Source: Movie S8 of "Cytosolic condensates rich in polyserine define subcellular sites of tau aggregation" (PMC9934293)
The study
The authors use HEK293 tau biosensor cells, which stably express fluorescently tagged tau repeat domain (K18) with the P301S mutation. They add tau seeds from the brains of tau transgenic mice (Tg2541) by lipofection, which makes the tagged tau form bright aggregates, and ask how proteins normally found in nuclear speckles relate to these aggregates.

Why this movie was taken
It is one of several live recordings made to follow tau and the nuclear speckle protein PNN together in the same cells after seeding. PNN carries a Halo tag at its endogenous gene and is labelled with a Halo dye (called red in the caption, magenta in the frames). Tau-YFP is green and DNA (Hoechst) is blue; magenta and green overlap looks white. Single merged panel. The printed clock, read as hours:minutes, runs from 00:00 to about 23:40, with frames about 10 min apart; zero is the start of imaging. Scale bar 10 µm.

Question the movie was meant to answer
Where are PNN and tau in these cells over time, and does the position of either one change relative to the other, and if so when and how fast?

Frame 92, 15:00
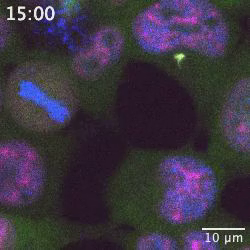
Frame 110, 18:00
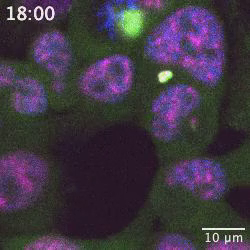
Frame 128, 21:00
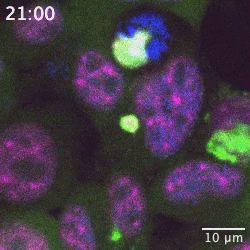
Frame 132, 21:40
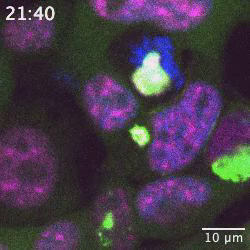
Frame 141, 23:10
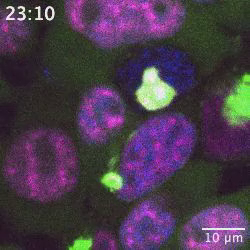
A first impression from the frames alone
A post-mitotic PNN granule may nucleate tau and then lose its PNN. A cell with no visible tau focus divides; PNN-rich foci remain in its daughters. One focus gains tau at 17:20. At 18:00 a PNN spot and weaker tau lie side by side, at 18:40 the body is a small tau star, and later it grows PNN-poor. The side-by-side arrangement suggests tau starting at a granule's surface while the granule then dissolves or is diluted. If so, late composition hides origin, and mitotic exit opens a window for aggregation. The spot is missing at 17:40, so continuity is uncertain.

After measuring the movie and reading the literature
Tau clump starts beside a short-lived post-mitotic granule
In one newly divided cell a tiny tau spot appears at or beside a leftover granule of the nuclear protein PNN, most of the PNN is gone from view within an hour or so, and the tau keeps growing, so its final colour says little about where it began.

What cannot be tested here comes first: this is one event, in one plane, every ten minutes, so the identity of the object and the cause of the PNN change are inferred.

When cells divide, nuclear speckle proteins collect in cytoplasmic mitotic interchromatin granules (MIGs), which normally disappear as the nucleus re-forms. Did one tau aggregate start on such a granule and then lose PNN?

The event is real, with corrected times. The mother shows no tau focus in plane. About five to seven PNN granules appear in the daughters from 16:50; they carry no resolved tau excess until 17:10, when the one still visible gains it (PNN z 7.8, tau z 5.2, 0.53 µm apart). The focus fades and is not found at 17:40. At 17:50 a bright PNN body carries tau on the same pixel; at 18:00 the two lie 1.19 µm apart, while a neighbouring aggregate is registered to about 0.1 µm. At 18:10 a weakly PNN-positive tau spot remains. Integrated PNN falls from 3059 to 602 in one frame and then scatters around zero, but small PNN peaks persist (z 4.1 at 19:30), so dilution of a weak remainder is possible. Tau grows about twelvefold.

Nuclear notch and focus rotate together across the gap, favouring one perinuclear site. But PNN:tau falls, jumps and falls again, which suits a separate granule docking briefly. I give 55% to a start at or beside a persisting MIG and 33% to two bodies. Dissolution is not shown. Granules in an earlier tau-free division vanish on a similar schedule, so PNN loss needs no action by tau.

Of five other movies, three (S3, S4, S6) show tau starting beside a granule. Marker fading is seen in one (S3, a non-mitotic speckle, by eye, with a faint remnant); three show persistence (S4, S6, S7), and S1 was not measured. None of the three MIG movies repeats the loss.

The paper already reports tau starting at MIGs and speckles, and says PNN remains associated (Fig 4; Fig S3). It scored 51 aggregates that contained SRRM2 at the end, so an aggregate that lost its marker would not be counted; how often that happens is unknown. PMC12926022 found labelled seeds inside PNN-positive MIGs before growth, which supports the origin and lowers its novelty.

Nothing here shows that mitotic exit raises onset: one of three divisions viewed, one of several granules. What survives is a single new case of a known origin, with most granule PNN gone soon after.

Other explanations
1. Two bodies: a weakly PNN-positive tau focus (f105-107, f111 on) and a separate PNN-rich MIG that meets it at f109-110 and leaves. About 33%. For: PNN jump at f109, resolved pair at f110, loss within one frame, and a bright PNN spot at the nuclear edge at f111 near the granule's former place. Against: same pixel at f109. Tau could still have started near a MIG, but the 18:00 pair would not show a granule giving rise to tau.
2. Independent start at the perinuclear notch (centrosome or aggresome-like place), where granules also gather. About 10%. For: focus stays by the notch. Against: first detected on the only visible granule. No centrosome marker; untested.
3. Inherited tau focus, out of plane in the mother. Not excluded by one plane; none seen at f84-101. Overlaps 1 and 2.
4. Bleed-through, chroma compression or channel shift. About 2%. Against: brighter granules at f103-104 give no tau excess; neighbour aggregate registered to 0.1 µm; a PNN-rich aggregate stays white in the same frames.

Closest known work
Nearest opened: PMC9934293 (source): tau starting at MIGs and CSs containing SRRM2 or PNN. What differs: it says the marker stays.
PMC12926022 (opened in passages): labelled tau seeds localise in PNN+ and SRRM2+ MIGs and CSs before local tau growth; polyserine sits on fibre surfaces. What differs: no marker loss found in the passages read; movies not viewed.
What is left as new: one example in which most granule PNN signal disappears soon after tau onset.
Abstract only: PMC8243890 (SRRM2 in AD lesions), PMC12143881 (ER aggregates cleared through mitosis), PMC7671692 (SRRM2/SON and speckles). Searches on condensate dissolution, MIG disassembly and tau in mitosis gave nothing closer. MIG clearance at mitotic exit: established knowledge, plus a check.

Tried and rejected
Rejected: channel misregistration for the 18:00 pair; bleed-through for first tau; simple defocus for the PNN change (ratios change); marker loss as a general rule (S4 SRRM2 granule stays at about 200-220 of 255 while tau grows; S6 PNN persists inside tau; S7 PNN about 100-125 to the end).
Not excluded: inherited focus out of plane.
Failed or unused: automatic granule count in S7 (0-3 where many are visible); S3 tracker moved off the granule after frame 96, so only crops are used; S6 PNN maxima after frame 48 confounded by saturation and nearby nuclei.
Excess of onset at mitotic exit: not testable. In this movie 1 of 3 divisions viewed shows a tau onset; the other two (viewed to f66 and f110) show none on visible granules. In the viewed division only 1 of about 5-7 detected granules gained tau.

